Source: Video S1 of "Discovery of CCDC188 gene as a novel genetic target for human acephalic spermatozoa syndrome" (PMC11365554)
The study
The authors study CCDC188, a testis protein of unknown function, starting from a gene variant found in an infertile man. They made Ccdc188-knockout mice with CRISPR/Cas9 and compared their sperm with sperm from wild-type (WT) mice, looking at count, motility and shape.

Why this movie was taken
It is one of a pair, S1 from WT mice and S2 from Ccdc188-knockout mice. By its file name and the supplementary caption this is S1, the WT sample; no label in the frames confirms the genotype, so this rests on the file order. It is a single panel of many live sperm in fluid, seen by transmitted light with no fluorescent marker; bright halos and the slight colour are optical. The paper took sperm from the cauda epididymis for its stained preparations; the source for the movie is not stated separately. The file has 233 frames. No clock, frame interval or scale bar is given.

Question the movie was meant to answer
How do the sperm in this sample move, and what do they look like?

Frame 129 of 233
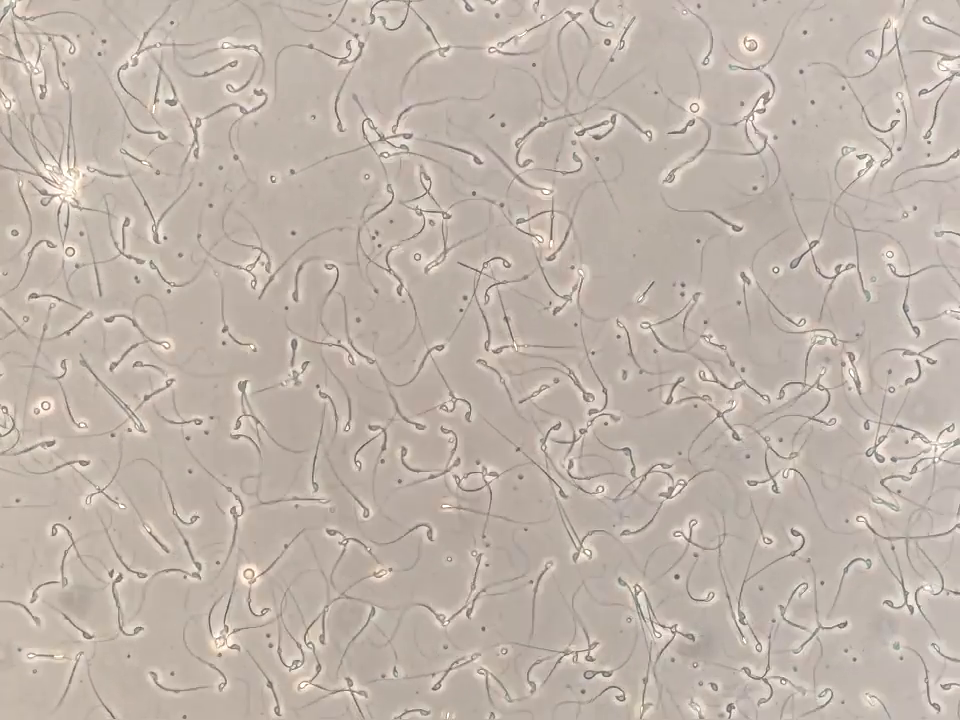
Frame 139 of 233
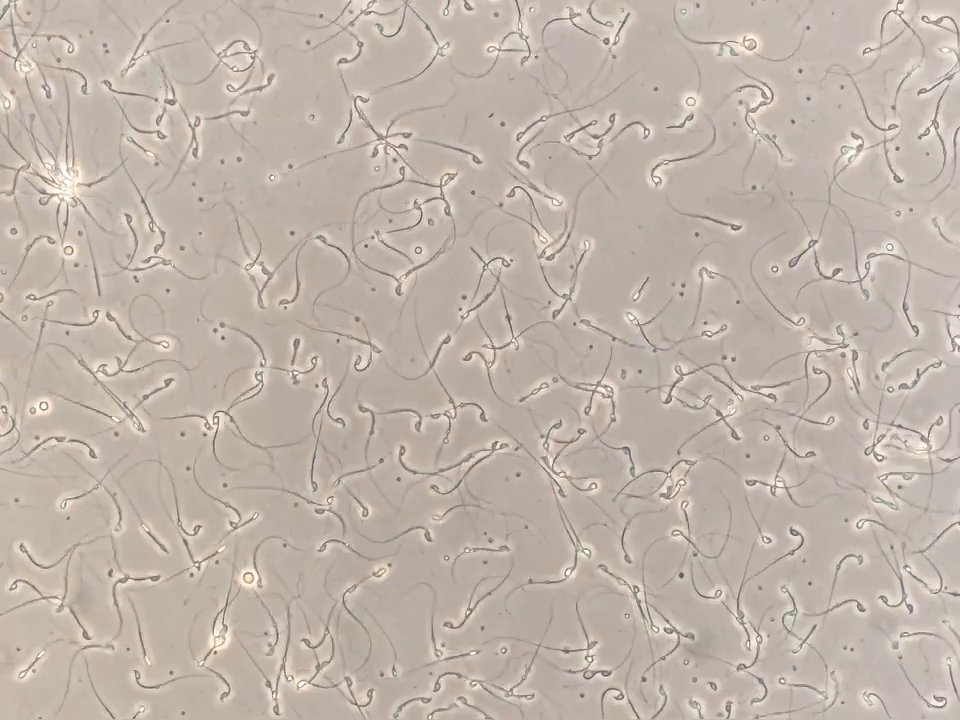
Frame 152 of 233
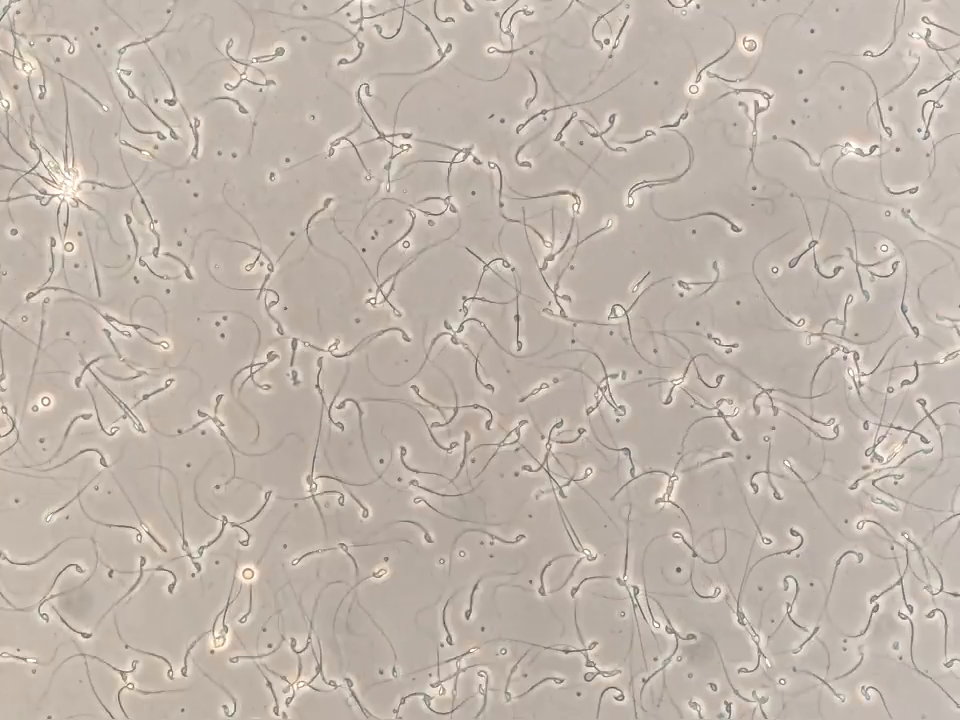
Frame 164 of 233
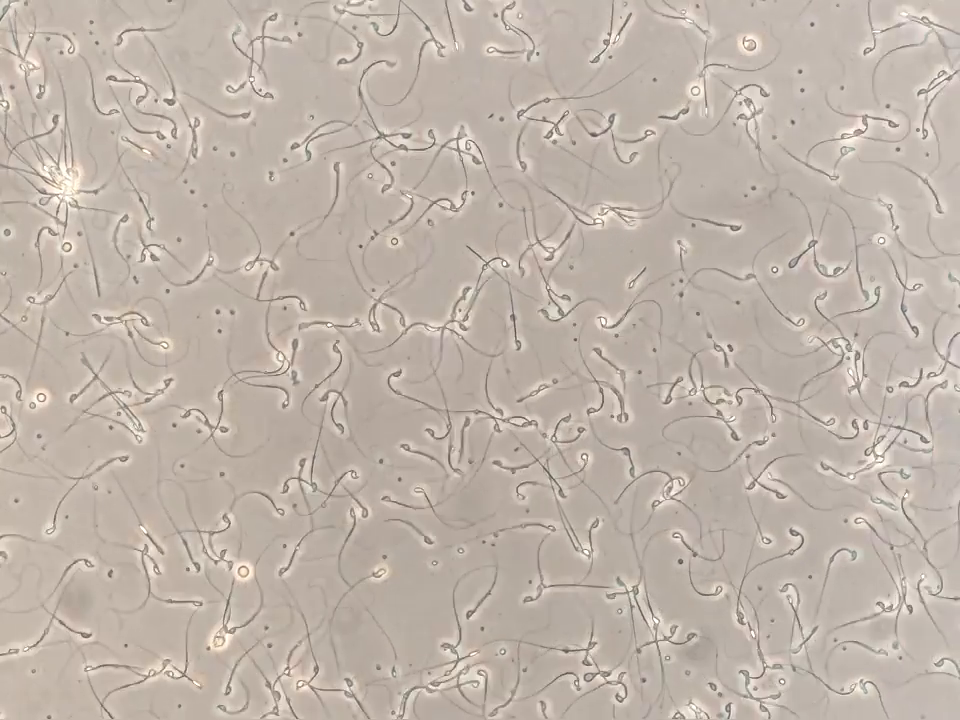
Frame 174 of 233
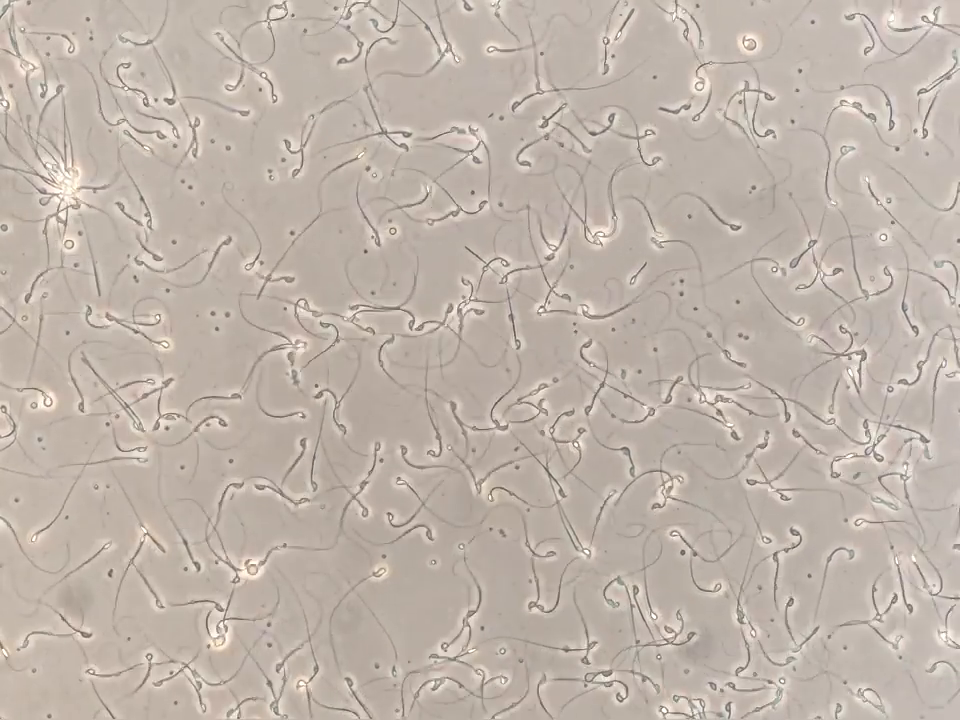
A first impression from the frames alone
Head-joined pairs travel as units, alternating between parallel, looped and crossed midpieces. Seen: a pair enters the open space, crosses it and meets another pair (about 160-164). A pair there shows a narrow loop at 179, parallel midpieces at 183-186, crossed midpieces with two distinct heads at 193, then parallel again at about 203. Inference: the heads are coupled by a loose, pivoting bond. The two beats slip between in-phase and out-of-phase, through shared fluid or contact. Identity through the 160-173 encounter is uncertain. Established: linked mouse sperm have been reported, but in-phase and out-of-phase switching within one pair is a useful handle on flagellar coupling.

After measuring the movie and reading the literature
Linked mouse sperm meet, join, and part
In one encounter in the movie supplied as normal mouse sperm, two two-tailed swimming units meet, swim side by side and part, so the single "crossing pair" first described is most likely two units.

Not tested: beat phase after joining, and phase order against unrelated neighbours. The first reader's claim that one pair switches between in-phase and out-of-phase needs both, so it is not shown here.

What was checked is the anatomy of one encounter, in every original frame from f150 and about every second frame from f132; there are no duplicate frames. Two linked units converge. In A two flagella meet at one head site. B has a two-hooked head at f144-149 and two midpiece ends at f151 and f157-159. So 1 of the 2 units is clearly two cells; the other could be a two-tailed cell.

Before contact A's midpieces mostly move together: their direction sweeps 73 deg with a fitted period of 4.8 frames, against 6.85 for B. Each fit covers only about three cycles, and the sampling may alias. A's arms stay within 17 deg on the outer ring, though over half of those frames were merged arms scored zero by eye and the inner ring once gave 25. At f160-172, as A meets a single sperm and then B, its opening is 18-43 deg. The rings disagree in several frames, so this is a loosening seen by eye and roughly measured, not antiphase. Its cause is untested.

The main correction concerns what follows. From f171-176 the two units abut and travel side by side. At f178 and f193 one arm of the supposed pair is a loop of two flagella and the other a thick arm. The "crossed midpieces with two heads" and the "parallel" view at f203 are therefore most likely unit against unit. The heads lie 10-24 px apart in twelve chosen frames. By f225-229 one unit, probably A, leaves with two midpieces. A loose link between units fits this, but contact without adhesion is not excluded.

The knockout movie, sampled only, showed no travelling joined pair; its headless, poorly moving sperm make it a weak control.

The source paper, in the parts read, plots count and motility and does not mention linked sperm. The supplementary figures were not opened as images. Babcock and colleagues reported head-attached mouse duos and trios. Immler and colleagues reported house mouse sperm groups and smaller groups attaching to each other. Synchronised beating is known for clustered mouse sperm and joined bull sperm.

What remains is one fully visible join-and-part sequence of two units, without a time or length scale. High-speed imaging of many labelled encounters, with unattached neighbours for comparison, would decide whether contact disturbs phase.

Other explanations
1. One bonded pair with a pivoting link that slips between in-phase and out-of-phase (about 7%). For: A alone does splay or form lenses (f160-172, f188, f229). Against: three strands at f178 and f193, and the two "heads" move 10-24 px apart.
2. One or both units is a single two-tailed sperm (about 10%, mainly A). For: A's head looks single throughout. Against: B has two hooks; head-joined sperm are established in this species. The first reader's pair would still be misread.
3. Chance overlap in depth for A or B as a unit (about 5%). Against: in A two tails trace to one head site across f140-172 wherever they can be separated.
Separately, about 25% that A-B contact is only steric or fluid guidance, not a bond: for, it opens repeatedly and ends; against, it lasts about 45-55 frames.
4. Aliasing, which applies to every reading: at about 5-7 frames per fitted beat, with no clock, the fitted periods may not be true ones and antiphase cannot be claimed.

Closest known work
Nearest, PMC4354980 (Babcock 2014; opened at passages): mouse sperm attached at the head as duos and trios, reversible attachments proposed, one trio progressing faster. Left as different: no duo-duo encounter and no within-duo phase in the passages read.

PMC1764683 (Immler 2007; passages): house mouse cauda sperm in vitro form groups of 3-30 attached at heads and flagella, and "often several smaller sperm groups attached to each other". This covers groups joining groups; only the frame-by-frame joining and parting is left.

PMC11584178 (eLife 2024; passages): synchronised beating of clustered house mouse sperm in the uterus; linked sperm rare there and no faster than singles.

PMC9591104 (bull; passages): head-joined pairs can beat synchronously. Different species.

PMC4123693 (Peromyscus): opened, but only a reference list returned; the abstract seen in search says aggregates swim straighter without more speed. PMC3973360 (Chlamydomonas flagella): search hit only.

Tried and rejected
Automatic ring detection worked only with hand-set heads and a clear background; arms were picked by eye, merged arms scored 0, and it was not used after f172. Results against a clean phase story: the two rings disagree (A f141: 17 deg at 30 px, 25 at 18 px; f165: 24 and 60; f170: 31 and 16), and crossing background tails add false peaks. The shuffle test (p about 0.003) ignores autocorrelation, so it shows only ordered motion and not that A and B have different true frequencies. Locking after joining was not measured. Pair speed: single tracks, the lone sperm faster. Not run: a neighbour phase null, a systematic pair census of S1 and S2.

